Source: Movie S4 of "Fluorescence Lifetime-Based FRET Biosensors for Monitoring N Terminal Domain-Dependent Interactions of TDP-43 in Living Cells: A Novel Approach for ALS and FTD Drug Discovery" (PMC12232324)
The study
The authors build live-cell FRET sensors for self-interaction of TDP-43, a protein linked to ALS and FTD, screen approved drugs with them, and test a hit, ketoconazole, in cells and in C. elegans.

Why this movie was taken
It is one of six example swimming recordings (control strain OW1603 or human TDP-43 strain OW1601; untreated, DMSO or 10 µM ketoconazole). This one shows untreated OW1601, which expresses human TDP-43 in all neurons (snb-1p::hTDP-43, with mtl-2p::GFP). Worms were synchronised at L1, grown about 3 days to L4, placed in M9 buffer on an NGM agar well and left 1 min before filming. Single greyscale view, worms dark on a light background; no fluorescence channel or labels. The methods state 30 s recordings; the file has 295 frames, so roughly 0.1 s apart if it covers the full 30 s. No scale given. Body bends per 30 s were counted with wrMTrck in ImageJ.

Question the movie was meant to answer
How do untreated worms expressing human TDP-43 in their neurons move in liquid, and how often do they bend their bodies?

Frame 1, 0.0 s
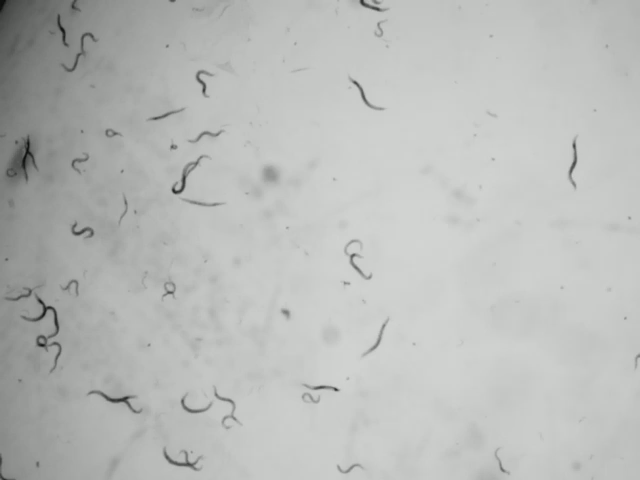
These are roughly forty *C. elegans* in buffer, each one a readout of its own motor circuit. In a healthy worm, cholinergic motor neurons along the nerve cord contract body-wall muscle on one side while GABAergic neurons relax the opposite side. Proprioceptive feedback passes the bend from segment to segment, and in liquid this gives alternating C-shaped bends. Wild-type adults can make over four single bends per second, about two full cycles [PMC2729753]; the companion control-strain recording shows about one cycle per second. Here every neuron expresses human TDP-43, an RNA-binding protein that is mostly nuclear, including in this strain [PMC10163326]. In other work the same strain bends less often in liquid and coils abnormally [PMC10163325], probably through disturbed RNA processing and weakened synaptic output, with muscle affected only secondarily. Counting body bends tests that output, but TDP-43 itself cannot be seen.

At this instant the worms hold very different postures: a few form open C shapes, several are nearly straight, and many carry two or more bends in an S or curl into closed loops. Muscle is therefore bent to very different degrees across the population, and the S shapes and loops differ from a typical swimming C. A still cannot separate a mid-stroke bend from a held coil or paralysis. Body size also varies, from thick, dark worms to thin, pale ones, suggesting uneven growth despite L1 synchronisation, so developmental delay could also affect bending rate.

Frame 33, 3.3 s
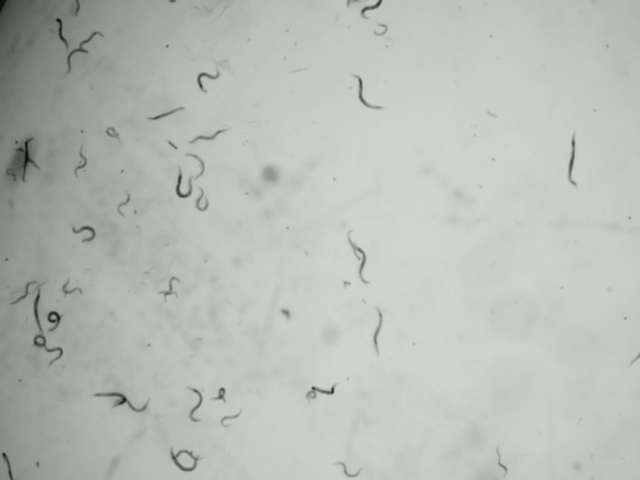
The motor circuit still drives bending in many of these worms, but the left-right alternation is irregular and often stalls. A worm in the centre reverses its C from one side to the other and back, so its two muscle sides do contract in turn. Its opposite bends come about 0.8-0.9 s apart, giving a full cycle near 1.7 s, against about one second in the companion control-strain recording. The isolated worm near the right edge instead holds one curve for about a second before straightening, and a thick worm in the left-hand cluster repeatedly curls and straightens toward the same side.

Some coils turn out to be transient: one open C near the bottom closes into a ring, stays shut for about a second, then opens into an S. The thick worm's neighbour tightens into a curl and keeps it, while a few S-shaped or looped worms barely change. Sustained curling suggests one side's muscle is not released on time, perhaps through weakened excitatory, inhibitory or proprioceptive signalling, though control-strain swimmers also coil occasionally. Most worms stay nearly in place.

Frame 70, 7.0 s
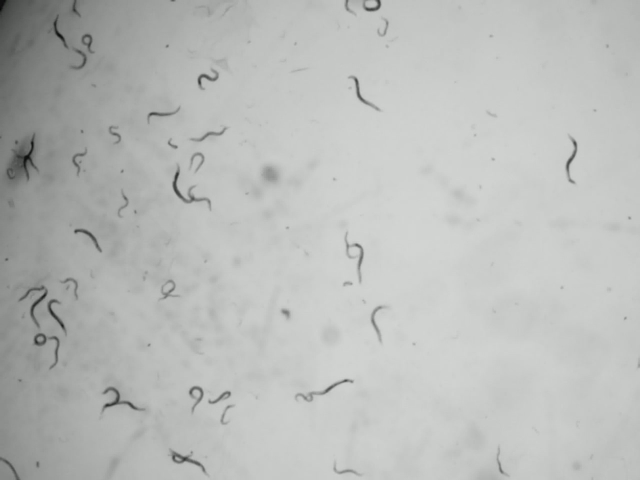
The motor circuits now separate into three kinds of output. Some still alternate: the central worm bends into a C on one side, straightens, then bends to the other. The thick left-hand worm also now bends both ways. Others bend on one side for too long. The isolated worm at the right deepens a single C, holds it for about 2.5 s in all and then relaxes into an S, a gradual course that is one slow stroke.

The thick worm's tightly curled neighbour opens over about two seconds, so its muscle can still relax. That points to delayed switching between sides, probably from disturbed excitatory, inhibitory or proprioceptive signalling, rather than a fixed contracture. A small ring-shaped worm just below it stays shut throughout, and an S-shaped worm in the upper left keeps its posture. Prolonged quiescence, paralysis or death could explain both.

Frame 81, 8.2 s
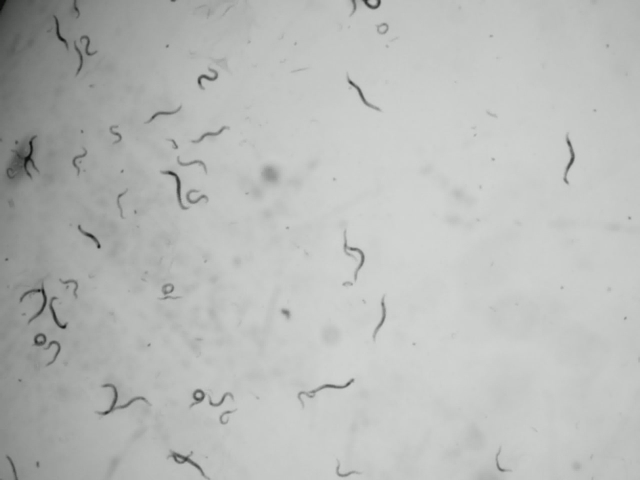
The motor circuit can still pass a bend along the body and switch sides, but it does so slowly. The central worm deepens its C, straightens and only begins a shallow opposite bend about 0.8 s after its deepest point. A full cycle at that pace would take well over a second, against about one second in the companion control-strain recording. The isolated right-hand worm's upper bend spreads into mid-body as the lower one shrinks, supporting one slow travelling wave. Proprioceptive coupling between segments therefore probably persists, with slowed rhythm generation or weak synaptic drive limiting pace.

Overbending also continues: two hooked worms, one near the top and one near the bottom, close into rings, so muscle on the inner side keeps shortening without timely opposition. The small left-hand ring and the upper-left S-shaped worm still do not change.

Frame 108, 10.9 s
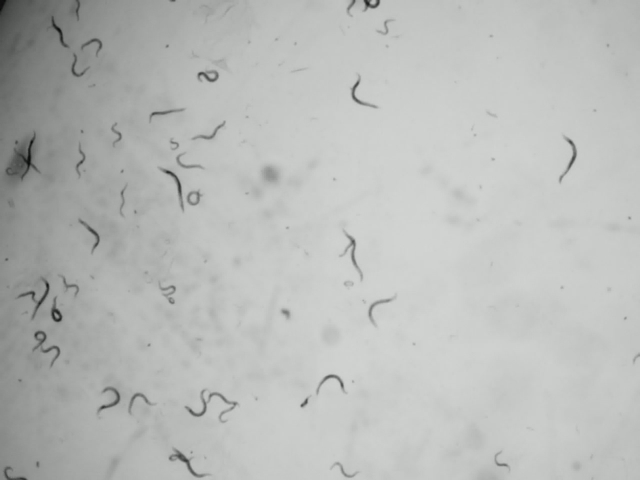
Several motor circuits are completing slow cycles of contraction and release, so the coils are mostly long, delayed strokes. The hooked worm near the bottom closes into a ring by about 9.1 s, stays shut for over a second, then reopens into a C bent the same way. Its inner muscle releases, but the opposite side has not yet taken over. A neighbouring ring opens into an S, while the thick left-hand worm's neighbour curls one end into a tight loop, so overbending can stay local.

The small left-hand ring also opens from about 9.6 s and the upper-left S tightens, so both are alive and quiescent, not dead or fixed as I had allowed.

Pace varies within this strain. The central worm flips its C within about half a second, close to a single stroke in the companion control-strain recording. The isolated right-hand worm passes smoothly from one bend to the opposite over about 1.8 s. Muscle can therefore switch at near-control speed; unreliable timing or drive from TDP-43-expressing neurons probably limits rhythm.

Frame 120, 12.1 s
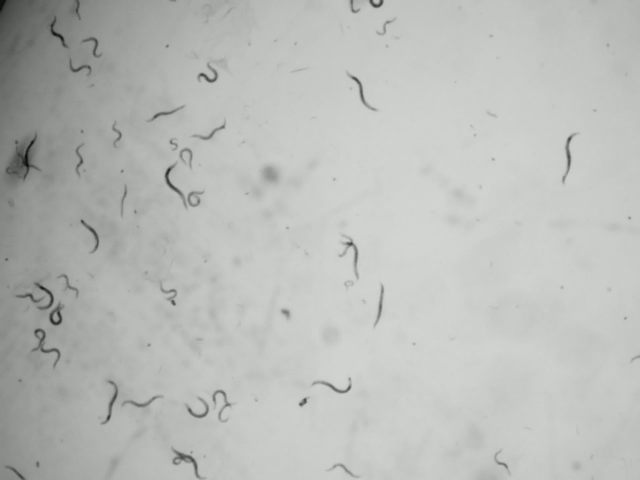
The motor circuits in several worms now reverse their bends by starting the new bend at one end and passing it along the body. The isolated right-hand worm holds its C until about 11.5 s, then its upper end bends the opposite way and it becomes an S by 12.1 s. A C-shaped worm near the bottom turns up one end while its original hump shifts toward the other, and the thick worm above the small ring also reverses from one end. Segmental coupling therefore persists in these animals. The leading end is probably the head, but I cannot identify it here.

The central worm goes from one C to its opposite in about 0.7 s, then takes about half a second to straighten. That stroke is only slightly slower than the roughly 0.5 s of the control strain, so this circuit can at times drive a near-control switch.

Coiling continues alongside: a thin worm above that ring curls nearly shut, while the left-hand cluster's tightly looped worm stays curled. Several small S-shaped worms barely move, so output remains uneven.

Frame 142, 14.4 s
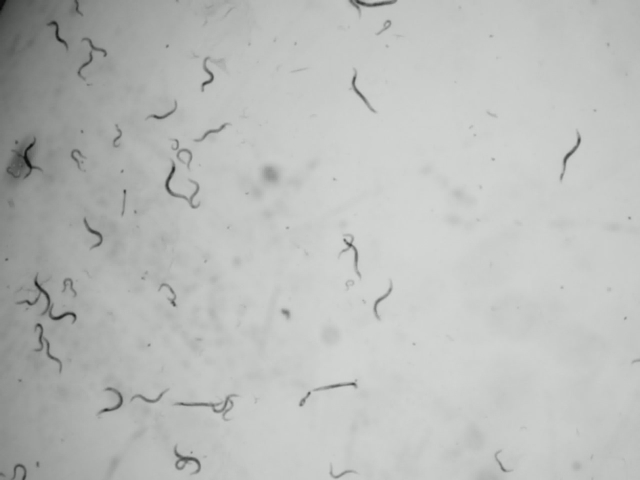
Motor circuits in these worms still build and release bends, but one cycle now often lasts more than a second. The central worm bends to one side by 12.6 s, passes through an S at 13.3 s and bends fully the other way by 14.0 s. That half-cycle takes over a second, about twice a control-strain stroke, so its earlier 0.7 s flip was not a steady pace.

Near the bottom left, another worm deepens a C into a ring by 13.7 s, then reopens still bent the same way. Its neighbour and the thick left-hand worm show different outcomes: the neighbour alternates sides, while the thick worm straightens and rebends on the same side. A C-shaped worm farther along the bottom also does this, which suggests that the opposing muscle sometimes fails to take its turn, probably from weak or mistimed neuronal drive.

The tightly looped worm in the left-hand cluster uncurls into an S within about 1.2 s, again arguing against fixed contracture.

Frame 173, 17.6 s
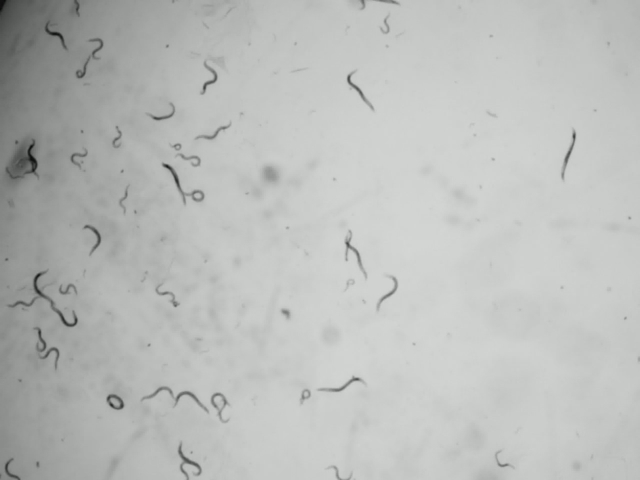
Motor circuits in this population keep slipping between slow alternation and repeated contraction on one side. The central worm's C is deepest at about 15.3 s, it is fully bent the other way only by 16.8 s, and its upper end leads the return by 17.6 s. That swing takes about 1.5 s, roughly three times as long as a stroke in the companion control-strain recording.

The bottom-left worm that coiled earlier only partly straightens, then closes into a ring on the same side from about 16.5 s and stays shut. The thick left-hand worm likewise bends, straightens and bends again toward one side, but now the side opposite to the one it favoured around 11-14 s. Its muscle on both sides therefore works, and the bias shifts with time, which fits mistimed motor drive better than one weak side.

A thin worm that had lain straight since about 12.5 s develops small waves after 15.4 s, so at least some stillness is temporary quiescence rather than paralysis.

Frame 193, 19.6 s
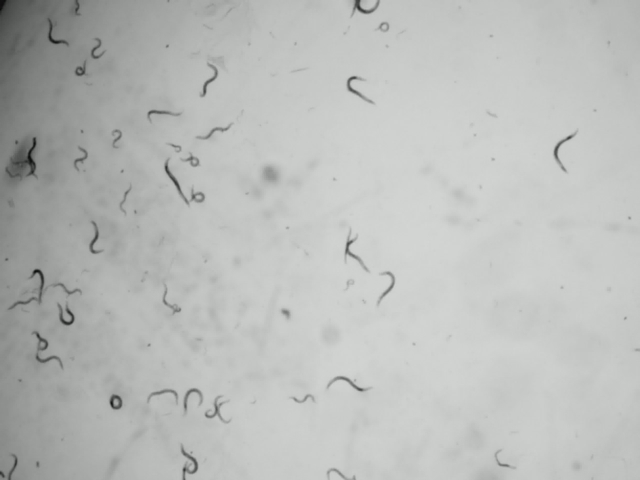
Several motor circuits are completing slow but organised waves, while others stay locked on one side. The central worm hooks its upper end by 17.9 s, passes that bend down the body by 18.3 s, bends the opposite way by 18.9 s, and by 19.6 s is back near its 17.6 s posture. That is a cycle of about two seconds, quicker than the slow swing before it but about twice as long as in the companion control-strain recording. A worm along the bottom likewise passes its hump from one end toward the other, so segmental coupling still works in both.

Next to it, a small ring-shaped worm opens into a shallow wave within about 0.7 s. The bottom-left coil instead stays shut for the full two seconds and tightens. A nearby arched worm deepens, widens and deepens again on the same side, with no opposite bend seen. The isolated right-hand worm pauses nearly straight, then spends over a second building one C. Rhythm timing and side-switching thus seem affected to different degrees, probably through uneven neuronal drive.

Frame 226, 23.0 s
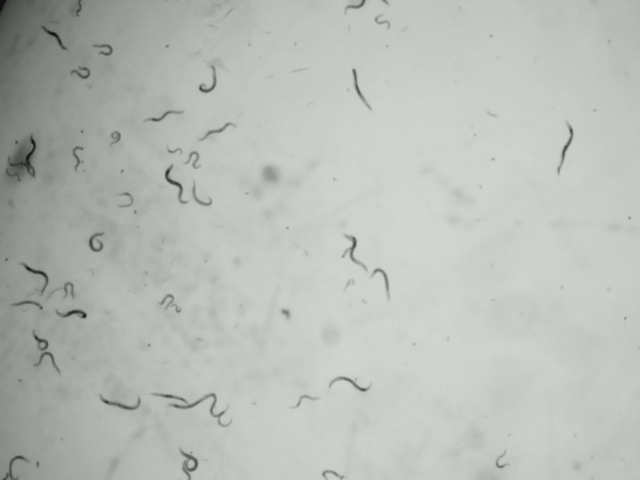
The motor circuits can still end a prolonged contraction, and long-held bends now release. The bottom-left coil stays a ring until about 21.7 s, about five seconds in all, then uncurls into a shallow wave within about 0.6 s. A small ring beside the thick worm also opens between 21.2 and 21.8 s, and a C-shaped worm in the upper centre holds its bend until about 21.2 s before slowly straightening. Slow holding followed by fairly quick release suggests that the switch between sides comes late, probably from mistimed motor drive. In the left half, an S-shaped worm meanwhile closes gradually into a near-ring over about three seconds.

The arched worm near the bottom straightens and bends shallowly the other way by 20.7 s, so its opposing muscle can be recruited, which weakens my earlier one-sided reading.

The central worm hooks its upper end again at 21.2 and 23.0 s, but after its C at about 21.6 s it only straightens before hooking to the same side. The opposite stroke has dropped out, so even the fastest alternator among the isolated worms loses its rhythm.

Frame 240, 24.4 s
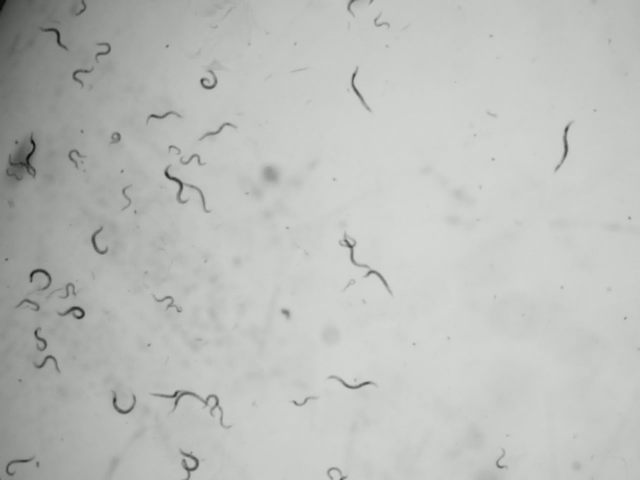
Motor circuits in several worms release one bend while building the next, though at very different speeds. The quickest is a worm overlapping its neighbours along the bottom left, which goes from a trough to an arch by about 23.5 s, flattens by 23.9 s and arches again by 24.4 s. Its two arches are 0.9 s apart, but it only flattens between them, so this is the same side contracting twice rather than a full cycle. A worm farther along the bottom instead spends the whole interval passing a bend from one end into mid-body. The isolated right-hand worm holds a C until about 23.9 s, then becomes an S, again consistent with coupling between segments.

Overbending persists: the upper-centre worm closes its hook into a near-ring, the thick left-hand worm deepens into a horseshoe, and its neighbour tightens one end into a loop. A small ring just below opens into a hook, so inner-side muscle can still relax.

The central worm also straightens and rebends shallowly to the same side without a clear opposite stroke. Variable neuronal drive probably explains this.

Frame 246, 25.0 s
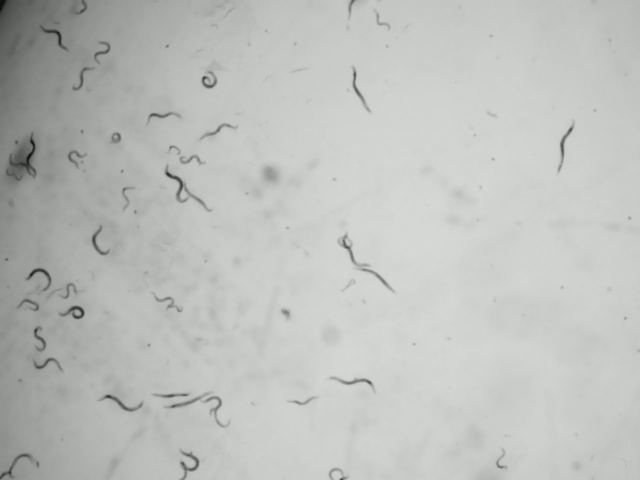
Motor circuits in several worms relax one bend while the next begins, over a span in which a control-strain worm would make about one stroke to the opposite side. In these 0.6 s no clearly visible worm passes from one full C to the opposite one. The bottom-left worm starts as a deep U; one end flattens and turns outward while the hump shifts toward the other, leaving a shallow S. Contraction is thus travelling along the body, again supporting intact segmental coupling.

Its overlapping neighbour unfolds from an arch to nearly straight. The central worm also straightens without a clear opposite bend. Meanwhile, the thick left-hand worm barely opens its horseshoe, its neighbour stays looped and the upper-centre worm winds into a tighter coil. Slow release and delayed side-switching therefore coexist, probably reflecting mistimed or weak neuronal drive. The companion control strain swims without such stalls in most animals, so TDP-43 expression is the likely cause.

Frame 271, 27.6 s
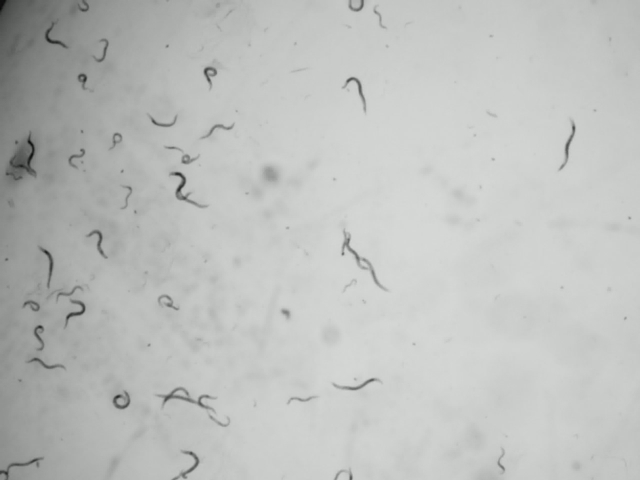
Delayed side-switching is now resolving in several motor circuits. The thick left-hand worm opens its horseshoe by 25.8 s, bends shallowly the other way at 26.3 s and starts back toward its first side by 27.6 s, so its opposing muscle is recruited, though later and more weakly. The isolated right-hand worm builds a C by 26.3 s and relaxes through an S to near its starting posture, about 2.5 s in all, without forming an opposite C. A C-shaped worm above the thick one reverses from its upper end, again consistent with segmental coupling.

Overbending can also develop quickly: the bottom-left worm goes from a shallow U at 25.8 s to a ring by 26.7 s and stays closed. The muscle can thus shorten fast, which suggests timing rather than contractile strength limits its rhythm, probably through disturbed motor drive. The thick worm's looped neighbour opens between 25.8 and 26.3 s, yet stays bent the same way. The upper-centre coil briefly looks like a short rod, probably because it turned edge-on, then loosens.

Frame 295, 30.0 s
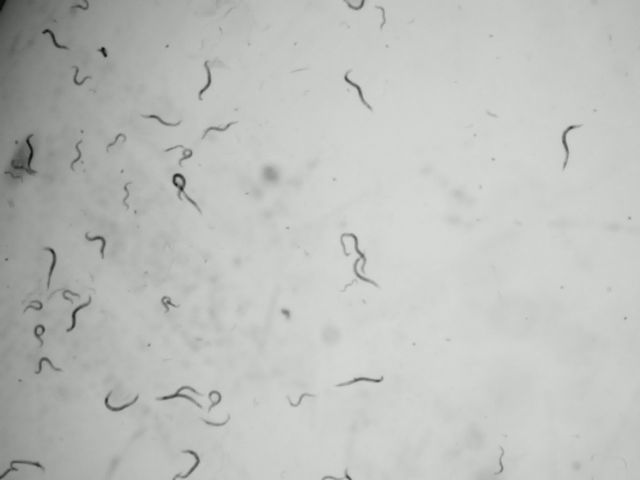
Motor circuits end the recording as they began: bends travel and reverse, but slowly and unevenly. The thick left-hand worm swings its upper end from one side to the other and back in just over two seconds. The isolated right-hand worm holds a C until about 29.2 s, then reverses from its upper end, again consistent with segmental coupling.

The bottom-left ring opens quickly after 28.0 s, but the worm nearly straightens and curls again toward its first side, so the opposing muscle is only weakly recruited. The upper-centre worm uncoils over about two seconds, whereas a dark worm left of centre loops one end by 28.4 s and stays looped.

Across the movie, reversible coils argue against fixed contracture, and delayed, variable switching suggests disturbed motor drive. Worms that can be followed individually change bending side about 7 times per 30 s on average (median 6), with no rise or fall from start to end; the central worm, at about 26, is the fast exception. The companion untreated control-strain recording gives about 43, so the deficit goes with TDP-43 expression.

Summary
*C. elegans* swims when motor neurons contract body-wall muscle on alternate sides and proprioceptive feedback carries each bend along the body. In these worms every neuron expresses human TDP-43, and the rhythm runs slowly and irregularly from start to finish. At 0.0 s the worms already hold mixed C, S and looped postures. The isolated right-hand worm passes bends along its body around 8 s, 12 s and 29–30 s, so segmental coupling persists. The central worm cycles in about 1.7 s early on and in two to nearly three seconds between 15 and 20 s, though single flips can be near control speed, and after about 21.6 s it bends repeatedly to one side. Other worms overbend: a bottom-left worm closes into a ring at about 16.5 s, stays shut until about 21.7 s, uncurls, closes again by 26.7 s and is an open C at 30.0 s. The thick left-hand worm bends repeatedly to one side, then later to the other. Several apparently still worms later move. Muscle therefore contracts and relaxes, but the switch between sides is unreliable, probably because motor drive is mistimed or weak. The bending rate shows no overall recovery or decline.

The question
Untreated TDP-43 worms move by slow, uneven bending, with pauses, repeated same-side bends and temporary coils, and most travel little. In 26 worms that could be followed without overlap, the body changed bending side about 7 times per 30 s on average (median 6), or three to four full cycles. The central worm, at about 26 per 30 s, was the fastest. The untreated control-strain recording, measured the same way, gives about 43 (median 48), roughly one full cycle per second, so TDP-43 worms reach about a sixth of the control rate. Their net travel is also about a quarter of control, in body lengths per second. The companion TDP-43 recordings give about 5 with DMSO and 14 with ketoconazole, in the direction of partial rescue. These are single recordings per condition; overlapping and coiled worms are under-represented, and small S-shaped bends that do not change the whole body's side are not counted.

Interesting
First, coils reopen and often rebend on the same side (bottom-left worm, 16.5–30.0 s). Opposing muscle may be recruited late through faulty cholinergic, inhibitory or proprioceptive signalling. Abnormal coiling is reported in this same strain, and coiling is often seen with abnormal cholinergic signalling [PMC10163325]. I am confident of the behaviour but not the cause; a control-strain worm also coils for about a second. Calcium imaging of both muscle sides and motor neurons, plus optogenetic stimulation of cholinergic and GABAergic neurons separately, would test it.

Second, many worms, especially small ones, hold S shapes with several bends rather than a swimming C (17.6 and 24.4 s). They may be using a crawling-like gait, or touching the agar. My confidence is low to moderate. Curvature maps in deeper buffer, with serotonin or dopamine manipulation, could separate these.

Third, body size varies despite synchronisation, the tracked worms are about 30% shorter than those in the control recording, and several small worms move little. Delayed development, uneven hatching or stray progeny are possible. Delay alone is unlikely to explain the irregular bending, because wild-type larvae beyond the earliest L1 already swim with coordinated, adult-like postures [PMC10939432]. I am fairly sure of the size difference, unsure of its cause. Measuring length, stage and bend rate per worm in both strains would test it.

